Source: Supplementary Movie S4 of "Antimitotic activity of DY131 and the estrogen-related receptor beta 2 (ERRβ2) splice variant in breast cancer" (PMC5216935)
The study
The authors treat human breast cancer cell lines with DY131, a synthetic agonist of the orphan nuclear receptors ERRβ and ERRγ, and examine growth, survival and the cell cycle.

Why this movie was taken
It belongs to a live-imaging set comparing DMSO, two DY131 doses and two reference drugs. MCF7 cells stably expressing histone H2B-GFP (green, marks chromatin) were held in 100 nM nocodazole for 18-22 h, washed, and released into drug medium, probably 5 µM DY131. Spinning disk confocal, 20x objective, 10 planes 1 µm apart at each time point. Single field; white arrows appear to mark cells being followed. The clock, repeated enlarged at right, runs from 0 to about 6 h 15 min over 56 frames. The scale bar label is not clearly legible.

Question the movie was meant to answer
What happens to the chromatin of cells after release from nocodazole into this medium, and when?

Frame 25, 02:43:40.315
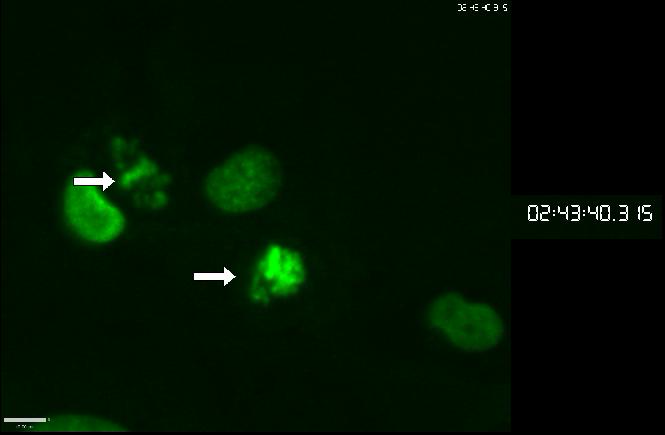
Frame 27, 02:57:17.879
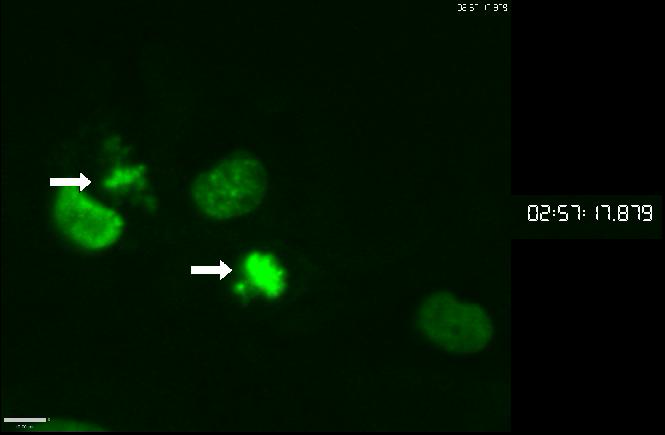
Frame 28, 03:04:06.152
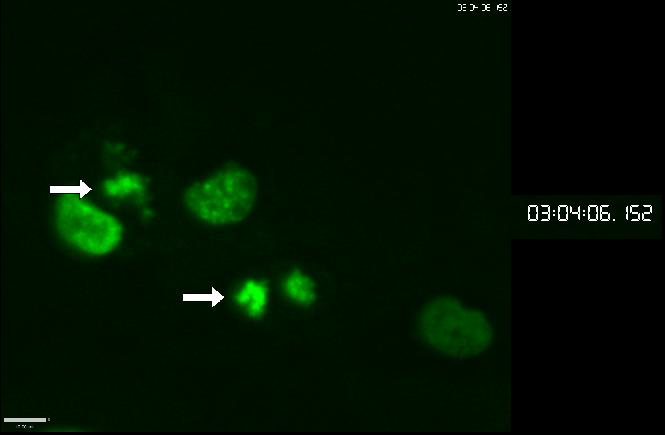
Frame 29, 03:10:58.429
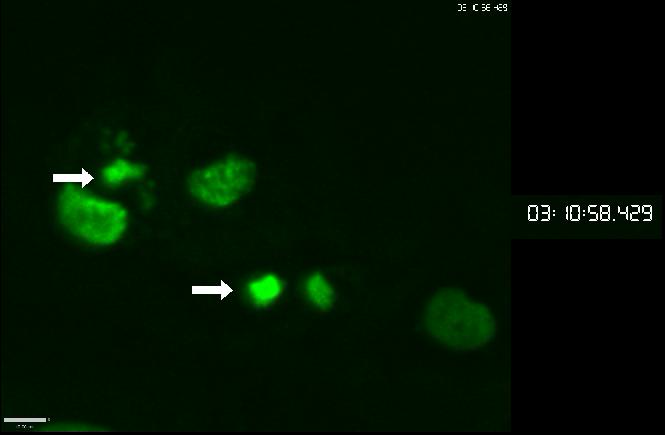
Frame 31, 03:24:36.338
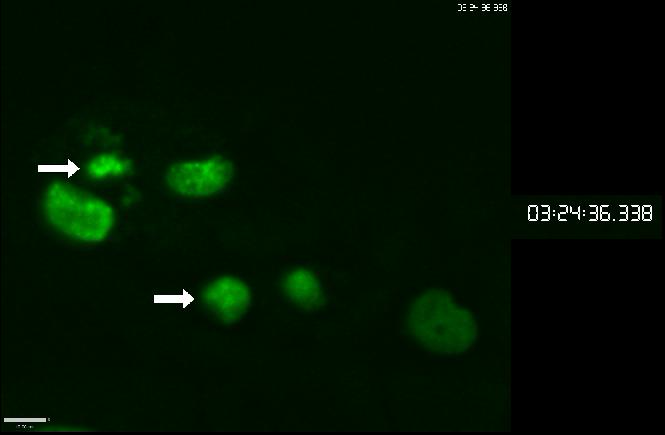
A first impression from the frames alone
A near-bipolar plate held for about 1.5 h is converted into a three-way segregation. Seen: a central bar is present from about 2 h 30, lengthens by 3 h 45, bends into a V at 4 h 05 and breaks into clumps by 4 h 33. It regroups as an open V at 4 h 46, and three groups are separate by 5 h. Inference: the cell first worked with two dominant poles, then gained or split one while mitosis continued. This differs from a spindle that is multipolar from the start. Known: prolonged mitosis can cause cohesion fatigue, centriole disengagement and pole splitting, so the drug need not be the cause. The unusual part is that order is lost and then regained on new axes, which simple scattering of a plate does not explain.

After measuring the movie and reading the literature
A flat chromosome plate becomes a three-way division
One breast cancer cell held most of its chromosomes in a nearly normal flat plate, with stragglers at both ends, for over an hour and a half, then the plate bent and broke up and the chromosomes went three ways instead of two; reshuffles of this kind have been filmed before in other human cell lines.

In one cell of the three condensed at the start, a plate of chromosomes held for about 1 h 42 and was then re-sorted into three nuclei. No file carries a spindle or kinetochore label and no equally delayed cell without DY131 was filmed, so when the third pole arose, how, and whether the drug matters are untested.

The sequence is as first described. A bar forms at about 2 h 23 to 2 h 30, bends into a V at 4 h 05, breaks up, and by about 5 h is three bodies that swell into nuclei. One correction: chromosomes sit beyond both faces of the bar from the beginning, and a few never join it.

The main worry was that plate and polar clusters had each simply become a nucleus. The H2B signal says otherwise. Before break-up the plate held 82-91 percent of the chromatin; afterwards top, central and lower-right bodies held about 20, 41 and 39 percent. Total signal fell about 10 percent, far too little to explain this. A functionally tripolar exit is well supported.

A late third pole is only the leading guess. Against it, a ring-like lower-right cluster held 31-35 percent at frames 23-24, as an early extra pole might. The opening of the V changes direction, but frame 42 breaks the trend and the cell itself turns, so it is weak evidence. The cell had also come from 18-22 h in nocodazole.

Across the other movies, three-way conversion appears in 0 of 3. In the 10 micromolar file one cell holds a similar plate from about frame 11 to 38, loses it, and shows two masses at the last frame; the published figure shows it as two nuclei. Of two such plates, one therefore ended three ways and one two ways. Two DMSO plates lasted about 34-41 min and both divided two ways. The flavopiridol and paclitaxel files are pixel-identical.

The source paper uses this very cell in Figure 8A, with three nuclei in its last panel, yet the passages read mention only delay, disorganized plates and lagging chromosomes. Its scoring accepts 'two (or more)' daughters.

The event is of a known kind. In H2B-GFP films of multipolar mitoses, 7 of 12 switched polarity, with metaphases averaging 91 min. Tubulin films show bipolar spindles gaining a pole, and long metaphase leads to scattering, rotation and extra poles. What remains is one more example, in a drug setting where the paper gave only fixed end states.

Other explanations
(1) Tripolar from the start, with two poles close together or one hidden in depth. For: 31-35 percent of chromatin in a ring-like lower-right cluster at 23-24. Against: a straight bar for about 1.5 h holding 82-91 percent at 34-38. Probability 0.35; not excluded.
(2) Slippage in which plate and polar clusters simply became three nuclei. For: the three bodies lie in the same order as the earlier plate and clusters. Against: the lower-right body rises from 3-6 to 38-40 percent and the central body falls to about 41. 0.07.
(3) A tilted or curved bipolar plate that rolled. For: the cluster axis turned about 24 degrees; rolling is known. Against: three nuclei, all containing plate or added chromatin. 0.05 as the whole explanation; likely as a contribution.
(4) Artefact of focus, bleaching, splice or neighbour nucleus. For: 10 percent signal loss. Against: no duplicated frames, no saturation in the plate, change far larger than 10 percent. 0.03.
Cohesion fatigue is not exclusive of these: scattering, rotation and extra poles after long metaphase are known, though scattered cells mostly stay arrested. It needs kinetochore pairs and was not testable.

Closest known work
Nearest: PMC2289843 (opened). H2B-GFP films of 12 multipolar mitoses; 7 showed polarity switches, six of these between metaphase configurations before anaphase; mean metaphase 91 min (16-220); unequal segregation; exit without global checkpoint satisfaction. Same kind of event and duration. What is left as new: one cell in MCF7 after nocodazole and DY131 whose first configuration was a near-bipolar plate.
PMC4198083 (opened): labelled tubulin shows a bipolar spindle gaining a pole, with chromosomes re-organizing on it and rolling; cause is CENP-W loss, in HeLa, faster.
PMC3149067 (opened): long metaphase gives scattering, rotation, then extra poles and disengaged centrioles; some HeLa cells after monastrol washout segregate three or four masses. Scattered cells mostly remain in mitosis.
PMC5474744 (opened): mitotic delay causes centriole disengagement; HSET keeps most spindles bipolar, about 10 percent multipolar.
PMC2719800 (opened): high multipolarity in prometaphase, low in anaphase, attributed to pole coalescence, mostly the reverse direction.
PMC6721694 (opened): multipolar divisions of MCF-7 after heat stress.
One search for DY131 with centrosome and multipolar found only the source paper on this drug.

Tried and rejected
Tested whether the three nuclei are just the earlier polar clusters plus the plate: rejected by H2B mass at two thresholds. Simple thresholding merged the cell with the bright neighbour nucleus and was replaced by seeded watershed. Concavity values at 26-28 include a second component and were not used; the turn of the V is not relied on as evidence, because frame 42 breaks the trend and the cell axis turns too. Looked for a three-way exit in the other files: none. Use of s002 and s003 as separate drug controls was dropped because they are pixel-identical. Not runnable: pole, centriole and kinetochore tests; a matched long mitosis without DY131.

